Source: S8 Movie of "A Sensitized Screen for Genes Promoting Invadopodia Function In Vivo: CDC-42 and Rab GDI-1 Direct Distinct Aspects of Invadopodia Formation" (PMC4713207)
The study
The anchor cell is a specialised uterine cell that crosses the underlying basement membrane to contact the vulval cells in L3 larvae. It uses invadopodia, small F-actin-rich, membrane-associated protrusions at the face touching the basement membrane (the invasive cell membrane). The authors knock down genes by RNAi and image the cell in living, anaesthetised worms.

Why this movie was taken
It shows an anchor cell in a worm treated with RNAi against cdc-42, which encodes a Rho GTPase. It belongs to a set with wild-type, gdi-1 RNAi and vulvaless (lin-3 RNAi) animals. Cyan is mCherry::PLCδPH, expressed in the anchor cell, which binds the phospholipid PI(4,5)P2, a component of the invadopodial membrane. Magenta is laminin::GFP, marking the basement membrane. Single panel: 3D reconstruction of spinning-disc confocal stacks, lateral view, one frame per minute, about 40 min in total (39 frames in the file). Scale bar 5 µm.

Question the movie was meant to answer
Where in the anchor cell is the PI(4,5)P2 marker found over time when cdc-42 is knocked down?

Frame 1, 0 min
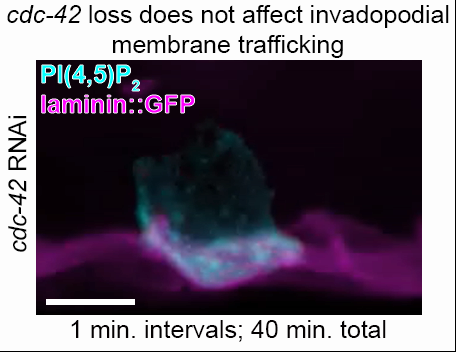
The anchor cell is poised on an apparently unbreached basement membrane, and its PI(4,5)P2 is polarised toward that sheet despite cdc-42 knockdown. The PH-domain marker is concentrated along the invasive membrane, whereas the lateral and apical membranes carry much less, apart from a stronger stretch on one flank. Within the invasive membrane the marker is uneven, with brighter patches that could be invadopodial membrane, although without an F-actin marker I can't confirm that. A few faint spots higher in the cell may be vesicles or surface membrane seen in projection. Laminin runs beneath the cell without an obvious gap and dips with its base; a small hole could be hidden by the overlapping signals.

From other work, the anchor cell normally builds and dismantles invadopodia within minutes, using actin to push on the basement membrane and recycling specialised membrane through endolysosomes, a route that needs GDI-1. CDC-42 promotes invadopodium formation, partly in response to a cue from the vulval cells. The experiment therefore separates two possibilities: CDC-42 may be needed to deliver this membrane, or mainly to drive actin assembly once it arrives. Polarity at this moment argues against a gross targeting failure, but only the time course can show whether the supply is maintained.

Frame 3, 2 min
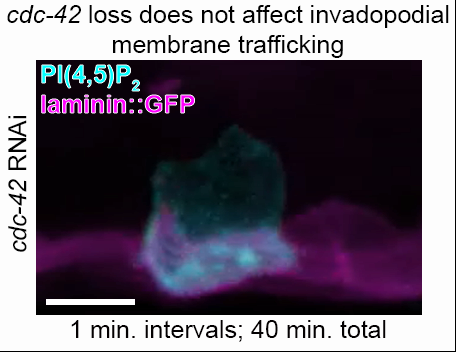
The anchor cell keeps its PI(4,5)P2 on the invasive membrane and seems to be gathering it into fewer, stronger domains. Two patches already present at the start persist: the one about 70% of the way along the face, toward the end away from the laminin-clad flank, sharpens by 1 min and is brightest now, about 1.6 times the mean of that face, while the other broadens. Marker along the rest of the face looks more muted, so the contrast has grown. Delivery or local synthesis of PI(4,5)P2, clustering of existing lipid, or membrane folding into a protrusion could each do this within minutes. Such foci fit invadopodial membrane, and their growth would mean that it can still assemble with CDC-42 reduced, though whether actin fills them is unknown.

The cell and the laminin sheet have tilted together, probably through movement of the worm, which exposes more of the invasive face. The fading of the brighter flank may therefore be partly a viewing effect rather than transfer of lipid to the base. Laminin still shows no clear breach.

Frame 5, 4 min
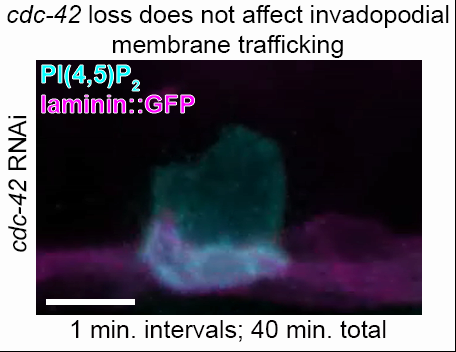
The anchor cell probably keeps its main PI(4,5)P2 domain in place while the whole view loses contrast, so no real disassembly can be read here. The site that was brightest at 2 min is still the brightest at 3 min, cut into two by banding that crosses both cell and laminin. At 4 min it remains detectable at about the same position but stands only some 1.3 times above the face, against about 1.6 before. Over that minute the laminin dims by about a quarter and a diffuse haze of marker fills the cell body, which is what blur or worm movement would do to every focus at once.

The second patch also stays recognisable within a more even sheet. Wild-type invadopodia turn over within minutes, and hydrolysis, endocytosis or sideways spread of lipid could work that fast, but this interval does not show it.

The polarity survives: the invasive membrane is still about three times brighter than the haze, which forms no discrete internal compartment. There is therefore no sign that reduced CDC-42 strands this membrane inside the cell. Laminin shows no clear breach.

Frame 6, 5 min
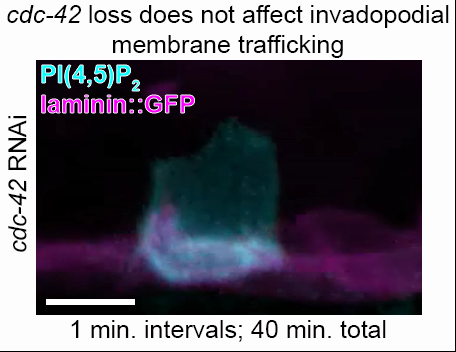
The anchor cell still holds PI(4,5)P2 in the same domain it had at 2 min, so this patch looks like a lasting territory rather than a focus built afresh. The bright patch lies about 70% of the way along the invasive face, where the strongest patch has been since the first minutes, and it again stands about 1.5 times above the face. The membrane between it and the opposite rim stays more even. Vesicle delivery, local synthesis or folding into a protrusion could maintain such a site with CDC-42 reduced, but its recovery since 4 min need not mean that lipid was added.

The view is still not fully clear: laminin remains dim and the diffuse haze in the cell body is as strong as at 4 min. The weakening at 4 min is therefore best read as blur over a domain that persisted.

The apical and lateral membranes carry much less marker, and the cell body shows only tiny specks within the haze, so polarity is holding. Laminin still shows no clear opening, even under the bright patch.

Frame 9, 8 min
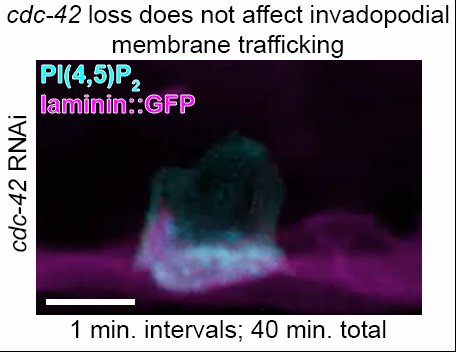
The anchor cell keeps its PI(4,5)P2 on the invasive membrane but shifts it there, from one dominant patch toward a string of domains along the edge nearest the cell body. The patch near one end stays distinct through 7 min, about 1.5 times the mean of the face. By 8 min the maximum lies about 0.6 µm nearer the middle, with weaker domains on either side, so this long-lived territory moves or is replaced by a neighbour rather than dispersing. Sideways movement of lipid, or local synthesis beside local loss, would fit. The haze of 4–5 min has mostly cleared, so blur explains less here, though tilt could still contribute.

At the foot of the flank where laminin climbs, the cell has a small PI(4,5)P2-positive spur, about 0.8 µm long, lying along the laminin at 6–8 min. It may be a short protrusion or membrane held by adhesion.

Faint marker just above the invasive membrane at 7–8 min may be endocytic or arriving vesicles, or simply lateral membrane in projection. The cell body forms no obvious internal build-up, and the sheet shows no clear breach.

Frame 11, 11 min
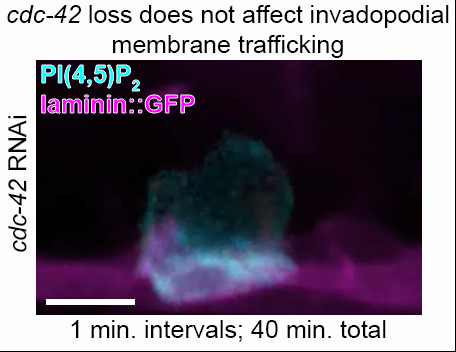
The anchor cell sorts its invasive membrane into PI(4,5)P2-rich and PI(4,5)P2-poor territories while keeping the lipid polarised to that face. At 9 min the marker strengthens near the edge facing the cell body and at one corner; by 11 min bright bands border a central patch where it is much weaker. Loss of PI(4,5)P2 there by hydrolysis or endocytosis, or its sideways movement into the surrounding membrane, could do this within about 3 min. The cell also shifts and its outline changes slightly, so a cupped base seen from a new angle could exaggerate the pattern.

Laminin remains visible through the poor patch, so this is membrane remodelling rather than evidence of a breach. The faint spot just above the invasive membrane stays in nearly the same place throughout, which makes the arriving or endocytic vesicle I suggested at 8 min less likely than a membrane fold or a stationary compartment. The cell body remains dim, so reduced CDC-42 still causes no evident internal build-up.

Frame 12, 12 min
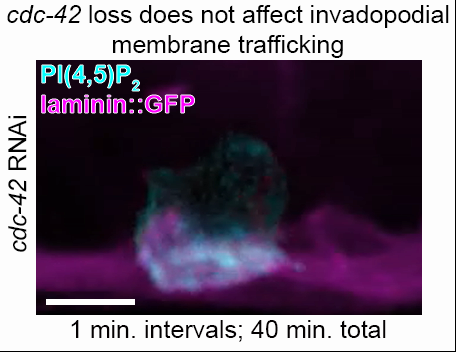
The anchor cell puts out, or reveals, a thin PI(4,5)P2-positive process at one corner of its base. A small spot now lies just beyond that corner along the laminin, about 1.5 µm from the edge of the bright base, with only faint signal between. It is probably the tip of a thin process, though a fragment of shed membrane would look similar in a single frame. The corner, the flank above it and the neighbouring laminin all shift by about 0.5 µm together, so the cell edge itself need not have retracted.

At the opposite foot, where laminin climbs the flank, the small spur present over the last minutes is no longer distinct. The cell therefore rearranges its edge at both ends of the base within a minute or so, although changing tilt may help to hide the spur.

Within the invasive membrane, PI(4,5)P2 sharpens into a compact focus near the middle, inside a band that was already rich. Local synthesis, delivery, folding or clustering of existing lipid could do this. The poor patch seen at 11 min is still there and only slightly filled.

Laminin continues under the focus without a clear gap. The cell body stays dim, so PI(4,5)P2 remains polarised with CDC-42 reduced.

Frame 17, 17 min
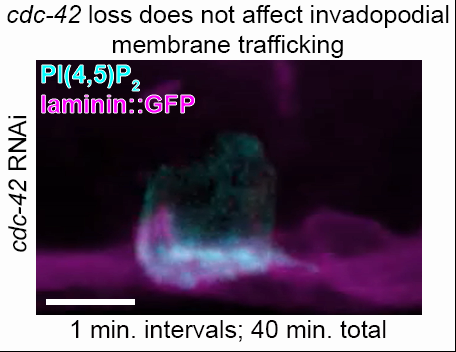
The anchor cell extends a thin PI(4,5)P2-positive process along the laminin while a second strong domain forms in the invasive membrane near that same corner. From 13 min the spot isolated at 12 min sits on a strand from the cell corner, so it was the tip of this process rather than shed membrane. Relative to the neighbouring laminin, the tip reaches roughly 1 µm further out by 15–17 min, about 2 µm beyond the bright base, while the flank above draws in by about 0.5 µm. Active outgrowth fits, but membrane left attached as the flank narrows would also help.

The 12 min focus weakens but stays recognisable in the same band. From 15 min another domain strengthens about three quarters of the way along the face, so the band along the edge nearest the cell body becomes the main store. The poor patch beyond it lasts to 16 min before starting to fill. Local synthesis, delivery or sideways clustering could do this, though tilt of the cupped base may sharpen the band.

The diffuse cell-body signal at 13 min lasts one frame, coincides with dimmer laminin and is probably an imaging fluctuation. Laminin shows no clear breach, and polarity persists despite reduced CDC-42.

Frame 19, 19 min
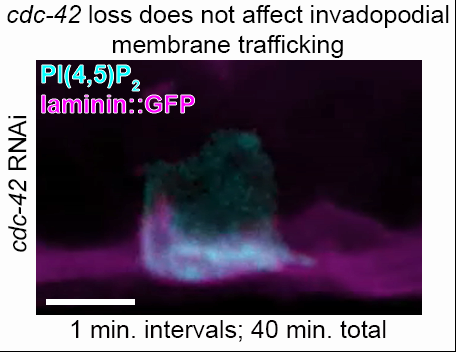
The anchor cell evens out PI(4,5)P2 across its invasive membrane while keeping the lipid on that face. The band next to the cell body holds through 18 min, then softens by 19 min. A patch at the opposite edge, already present at 17 min, becomes more distinct, so the intervening poor zone stands out less. Sideways spread from the band plus local synthesis or delivery at the patch would fit. However, the laminin pattern also shifts and softens at 19 min, so a small change in tilt or focus could account for some of it.

The thin process stays attached but stops lengthening; its tip looks blunter and perhaps slightly shorter. That gives no support for sustained outgrowth, though it could be a paused protrusion as easily as a membrane tether.

Diffuse marker in the cell body rises slightly at 19 min, as it did briefly at 13 min. It forms no bright internal compartment, so there is still no sign of trapped invadopodial membrane with CDC-42 reduced. Laminin shows no clear breach.

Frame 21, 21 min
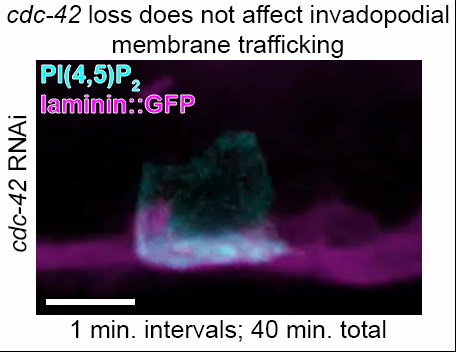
The anchor cell's lateral process loses most of its PI(4,5)P2 signal within a minute, while the domain near the middle of the invasive membrane sharpens. At 20 min the process is stout and bright along the laminin. By 21 min its signal about 1 µm out from the bright base has fallen to roughly a third, leaving a short point and a very faint streak that still reaches almost as far along the laminin. The process has therefore thinned or lost marker more clearly than it has retracted; a change of tilt in the same minute could also hide part of it.

The compact focus arises at a spot that was already the brightest of the rich band at 20 min, so clustering, local synthesis or delivery could strengthen it. The cell and laminin tilt together, making the face shallower, which might exaggerate it.

A curved spot just above the invasive membrane at 20 min, beside the laminin-clad flank, lasts one frame; it could be a vesicle or a fold. The cell body is dim again, so the diffuse rise at 19 min was probably a fluctuation. Polarity holds with CDC-42 reduced, and laminin shows no clear breach.

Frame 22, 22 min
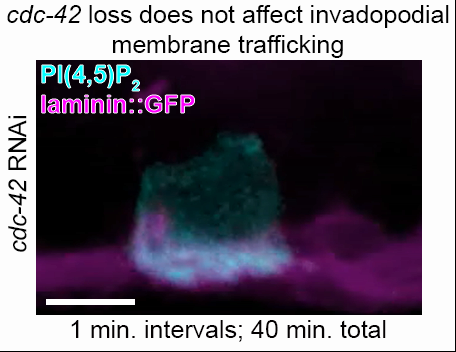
The anchor cell spreads PI(4,5)P2 over a more mottled invasive membrane, and its lateral process becomes traceable again. The 21 min focus weakens but is still the strongest spot, at about the same position, while a patch at the edge away from the cell body, only faint before, strengthens. Sideways spread or hydrolysis at the focus, with delivery or synthesis at the patch, could do this within a minute. However, a diffuse haze in the cell body and dimmer laminin show that blur is flattening the pattern.

The face also looks about 1 µm deeper, although the apical edge barely moves and the laminin beside the cell shifts and softens. Tilt exposing more of the cupped base is therefore the likeliest reason, and it may enhance the new patch; real bulging into the sheet is possible but unproven.

A dim stretch of marker runs from the corner along the laminin to where the process ended at 20 min. The process had therefore thinned rather than fully withdrawn.

The haze forms no internal compartment, so PI(4,5)P2 remains polarised with CDC-42 reduced. Laminin is thin and blurred under the patch, without a clear breach.

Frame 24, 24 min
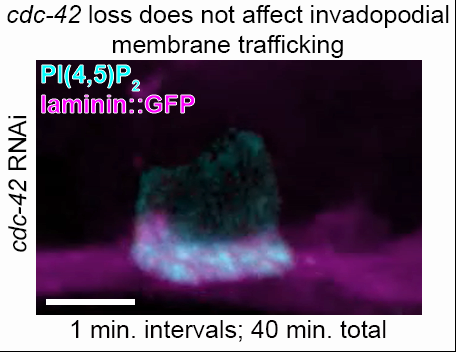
The anchor cell sharpens PI(4,5)P2 from a mottled pattern into several coexisting foci across its invasive membrane. By 23 min the patch at the edge away from the cell body has tightened, and the near-middle domain that was brightest at 21–22 min stands out again. By 24 min both persist, along with another close to the cell body and one at the corner that bore the process. Local synthesis, delivery or clustering could do this within 1–2 min; recovery from the blur at 22 min explains part of it, but not the corner focus, which is new. If these foci are invadopodial membrane, several can coexist with CDC-42 reduced, though their actin content is unknown.

The cell body dims as the foci strengthen, which would fit transfer to the base but is within its earlier fluctuations. The face stays about as deep as at 22 min, giving no sign of progressive bulging.

The lateral process dwindles: it is a dim stub at 23 min and only an isolated spot by 24 min, about 1.3 µm from the cell edge. It is therefore probably breaking up or thinning below detection as the corner behind it fills with PI(4,5)P2. Laminin shows no clear breach.

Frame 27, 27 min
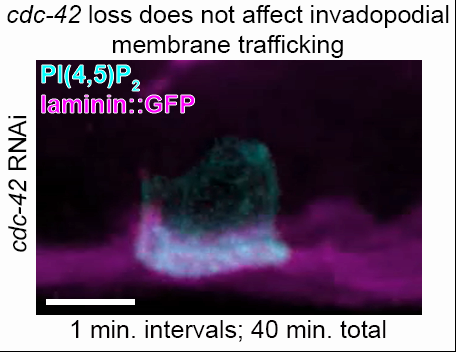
The anchor cell disperses most of its PI(4,5)P2 foci within about 3 min but retains the one at the corner. The patch farthest from the cell body fades first, over 25–26 min, while the corner focus becomes compact and the strongest of all at 25 min. Another focus is distinct near the cell body at 26 min, then blends into a nearly even sheet by 27 min. Even then the corner stays about 1.35 times brighter than the mean of the face, so it is the exception to the evening-out. Staggered gain and loss fit local turnover by delivery or synthesis against endocytosis, hydrolysis or sideways spread. The final evening-out is less certain, because the cell and laminin also change tilt and a slight loss of focus could merge foci.

The spot beyond the corner is gone by 25 min, so the last trace of the lateral process has disappeared.

An apical-corner patch strengthens by 26 min and persists, perhaps as folded membrane or a small PI(4,5)P2 pool. At its brightest it reaches a little over half the mean level of the invasive membrane, so polarity holds with CDC-42 reduced but the apical surface is not empty of this lipid. Laminin shows no clear breach.

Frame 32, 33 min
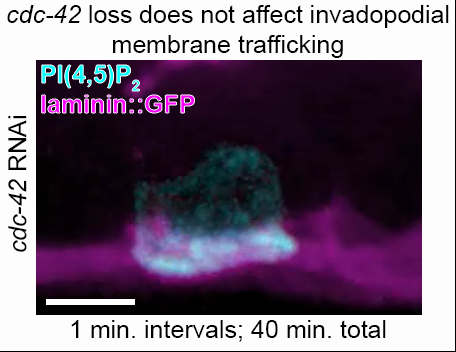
The anchor cell rebuilds distinct PI(4,5)P2 domains from the nearly even sheet at 27 min, so that evening-out was brief and CDC-42 reduction has not exhausted the supply. Patches reappear by 28 min. A domain nearer the cell body, about 40% of the way along the face, is present from 29 min and still visible at 33 min, and the corner stays enriched throughout. At the edge away from the cell body a patch strengthens at 29 min and weakens by 31 min; the strong one at 32 min lies about 1 µm nearer the laminin-clad flank, so it is probably a neighbouring domain. Some sites thus keep their lipid for minutes while others come and go, which favours local delivery or synthesis balanced by endocytosis, hydrolysis or lateral spread. The laminin ridge beside the cell also changes shape and sharpens, so tilt or focus may add contrast.

The invasive membrane also lengthens, from about 8.5 µm at 27 min to 9 µm at 33 min.

The apical patch becomes more diffuse by 33 min, at about half the basal level, with no further rise. Small specks above the base form no large internal pool. On the flank where laminin climbs, the marker is weaker by 32–33 min, perhaps through local lipid loss or a changed view. Laminin shows no clear breach.

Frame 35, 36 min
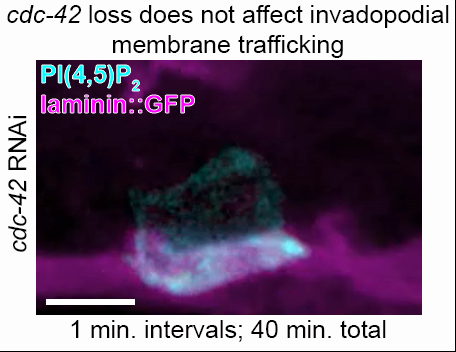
The anchor cell lengthens its invasive membrane and concentrates PI(4,5)P2 at the corner that is extending. The face grows from about 9.0 to 9.7 µm, and the corner, enriched over the past several minutes, tightens at 35 min into the strongest focus by 36 min, almost twice the mean of the face. The corner tip now tapers over 1 µm beyond the flank above, which barely moves, so a small basal protrusion along the laminin is likely, although a changed angle of view could stretch it. Local synthesis, delivery or folding into the protrusion could supply the lipid. Over the same minutes the central band fades and the long patch at the far edge shrinks to a compact spot, so gain and loss are again local rather than synchronous.

The invasive face also looks up to 1 µm deeper. The laminin beside the cell shifts and its ridge softens, so tilt probably explains much of this; bulging into the sheet is unproven.

The cell body looks hollower beneath an apical cap whose brightest part reaches about half the basal level. PI(4,5)P2 remains polarised with CDC-42 reduced, without an internal build-up. Laminin shows no clear breach.

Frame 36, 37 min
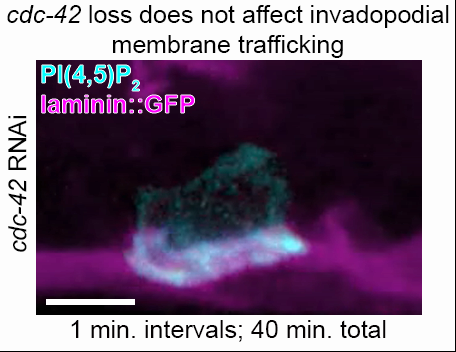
The anchor cell holds its strongest PI(4,5)P2 focus at the corner of the invasive membrane, while the base goes on lengthening at its other end. The corner focus stays compact and bright and its tip keeps its place, but the opposite end reaches about 0.3 µm further, so the face now measures about 10 µm. The cell body leans about 0.4 µm toward the enriched corner while the base does not follow, which could mean the base is held on the laminin as it spreads, or simply that the cell has tilted.

At the edge away from the cell body, the compact spot now joins a band curving up the opposite flank. A poorer zone separates this band from a central patch, as local synthesis, delivery or sideways spread could produce. The face is also about 0.4 µm shallower and the neighbouring laminin ridge sharper, which favours tilt over bulging for the depth gained at 36 min.

Tiny cell-body specks form no large pool, and the apical patch stays at about half the basal level, so polarity persists with CDC-42 reduced. Laminin shows no clear breach.

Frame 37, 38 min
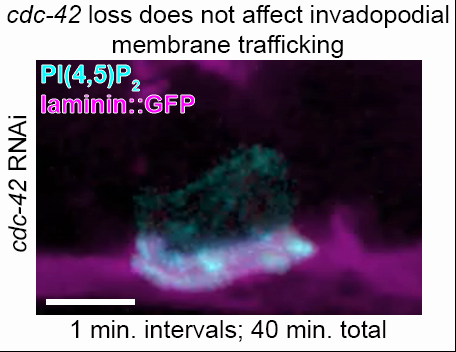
The anchor cell builds up a PI(4,5)P2 focus on its invasive membrane within a minute, so this membrane is still being remodelled after 38 min. A compact focus, nearly 1.8 times the mean of the face, forms near the middle at the spot where a diffuse patch lay at 36–37 min, so an existing site is being reinforced. The corner focus shrinks slightly but persists, and the spot at the far edge blends into an even band. Local synthesis, delivery or clustering could do this; opposite changes on one face argue against a simple brightness fluctuation.

The corner tip advances about 0.5 µm, but the base and neighbouring laminin ridge shift the same way, so most of this single step is whole-sample movement. The base moves too, which weakens the anchoring I suggested at 37 min. The length of the face, which does not depend on that shift, still edges up to about 10.2 µm.

Over 38 min, most PI(4,5)P2 stays polarised, without a large internal pool or clear laminin breach, although the apical patch has risen from about a third to about half of the basal level. That supports CDC-42 being dispensable for supplying this membrane, although knockdown may be incomplete and actin is unseen.

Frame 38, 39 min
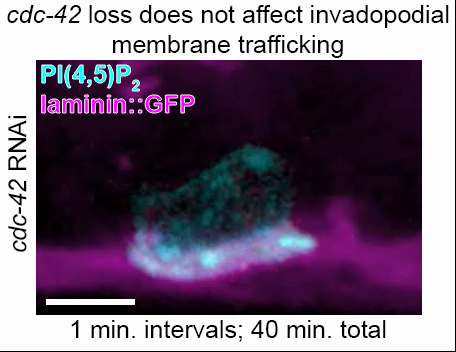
The anchor cell keeps its mid-face PI(4,5)P2 focus for a second minute while changing the lipid around it, so the focus seen at 38 min was more than a one-frame flicker. It is now rounder and tighter. A second patch strengthens near the cell body on the opposite side from the enriched corner, while the patch just inside that corner fades into its surroundings. The corner focus lengthens back along the base without its tip advancing, perhaps by lipid spreading or by merging with that fading patch. Delivery, synthesis or clustering could build the stronger domains.

The face looks about 0.6 µm shallower and the neighbouring laminin ridge blunter, while the apical edge stays put. Tilt could therefore bring separate patches together.

The apical patch becomes more distinct, reaching about 60% of the mean basal level, and small specks dot the cell body, possibly vesicles. This is the strongest apical signal of the movie so far. It could reflect some membrane delivered or kept apically, or apical membrane folded as the cell gets lower. The invasive membrane still carries the highest levels with CDC-42 reduced, and laminin shows no clear breach.

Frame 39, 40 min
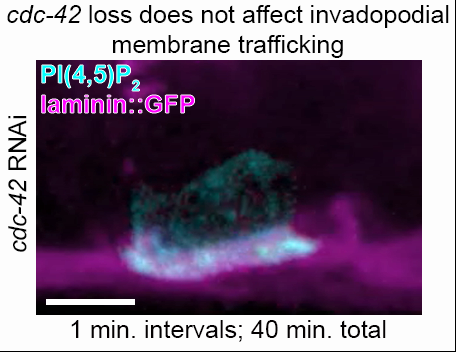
The anchor cell lets its mid-face PI(4,5)P2 focus fall back about 2 min after it sharpened, while rebuilding domains at both ends of the invasive membrane. The focus is again a diffuse patch, about as strong as at 37 min, and the one near the cell body on that side has blended away. Meanwhile the patch just inside the enriched corner, nearly lost at 39 min, returns as a distinct spot, and marker strengthens at the opposite end. Its reappearance in place makes the merging I suggested at 39 min less likely. Opposite changes on one face, while the neighbouring laminin ridge sharpens, argue against blur as the sole cause and fit local synthesis or delivery balanced by hydrolysis, endocytosis or sideways spread.

The base reaches about 0.3 µm further at the end opposite the corner and the apical edge sits about 0.3 µm lower. Each step is small enough to be tilt, but together they leave a lower cell on a base about 10.7 µm long. The apical patch spreads out and weakens to about half the basal level, with no internal build-up. The cell therefore ends with PI(4,5)P2 still mainly on its invasive membrane and remodelling despite reduced CDC-42, over laminin without a clear breach.

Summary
The anchor cell keeps PI(4,5)P2 concentrated on its invasive membrane for 40 min despite cdc-42 RNAi, while rearranging it within that face. Much of the pattern is site-persistent: one domain lasts from 0 to 7 min, another near the middle from about 8 to 16 min, and one at about 40% of the face recurs from 29 to 40 min, each flickering in strength. Other patches come and go in 1–3 min, and the face passes through bands round a poorer patch (9–16 min), several foci (24 min) and a nearly even sheet (27 min). Local delivery or synthesis balanced by endocytosis, hydrolysis or spread fits; blur explains the weak patterns at 4–5, 13 and 22 min. A thin process lies along the laminin from 12 to 20 min, fades at 21 min and is gone by 25 min. One basal corner stays enriched from 24 min, and the base lengthens from about 8.5 to 10.7 µm between 31 and 40 min. An apical patch rises from about a third to about half of the basal level. No large internal pool forms, and laminin shows no clear breach. In other work, actin drives protrusion against this sheet, CDC-42 acts upstream of WSP-1/N-WASP, and Rac signalling can compensate when CDC-42 is absent (PMC7815685); actin is not labelled here.

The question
With cdc-42 knocked down, the PI(4,5)P2 marker is found mainly on the invasive membrane throughout, in shifting patches, with weaker signal on the apical and lateral membranes and small specks in the cell body. This differs clearly from the gdi-1 and lin-3 RNAi cells of the set, whose apical patches reach about 0.7 and 1.3–3 times the basal mean; here the patch goes from about 0.37 to 0.55, and in the wild-type cell it falls from about 0.44 to 0.32. The match to wild type is not complete. The wild-type cell also has bright PI(4,5)P2-rich structures just above its invasive membrane, and this cell does not, though it is seen at a different tilt. The movie therefore supports preserved targeting, but only partly the on-screen conclusion that trafficking is unaffected: vesicle movement is not followed, knockdown in this cell is not measured, and each condition is one animal. Whether the foci are invadopodia is unknown without F-actin.

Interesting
1. The cell gets lower and its base longer. Its projected height falls from about 8.5 µm at 24 min to just over 7 µm at 40 min. The base first shortens (8.8 to 7.5 µm by 6 min), then lengthens, fastest after 31 min at about 0.2 µm per minute. Adhesive spreading without penetration is possible, but the neighbouring laminin also changes shape, so tilt may contribute. Volume and contact area from the original 3D stacks, against wild type, would test it.

2. The basal corner holds PI(4,5)P2 from 24 to 40 min and, after 31 min, tapers out to over 1 µm beyond the flank. It could be an adhesion, a slow protrusion or folded membrane. Persistence is fairly certain, cause is not. F-actin and integrin reporters, a second membrane marker and photobleaching of the PH probe could separate these.

3. The same corner bears the earlier lateral process, which extends about 1 µm by 15–17 min, fades sharply at 21 min and leaves a trace until 24 min. The corner focus appears just as that trace is lost. A smaller spur at the opposite foot is seen until about 11 min. These might be probing protrusions or tethers; the link to the corner focus is a guess. Faster imaging with F-actin and membrane markers, in wild-type and cdc-42 RNAi worms, would show whether actin precedes extension and whether CDC-42 matters.

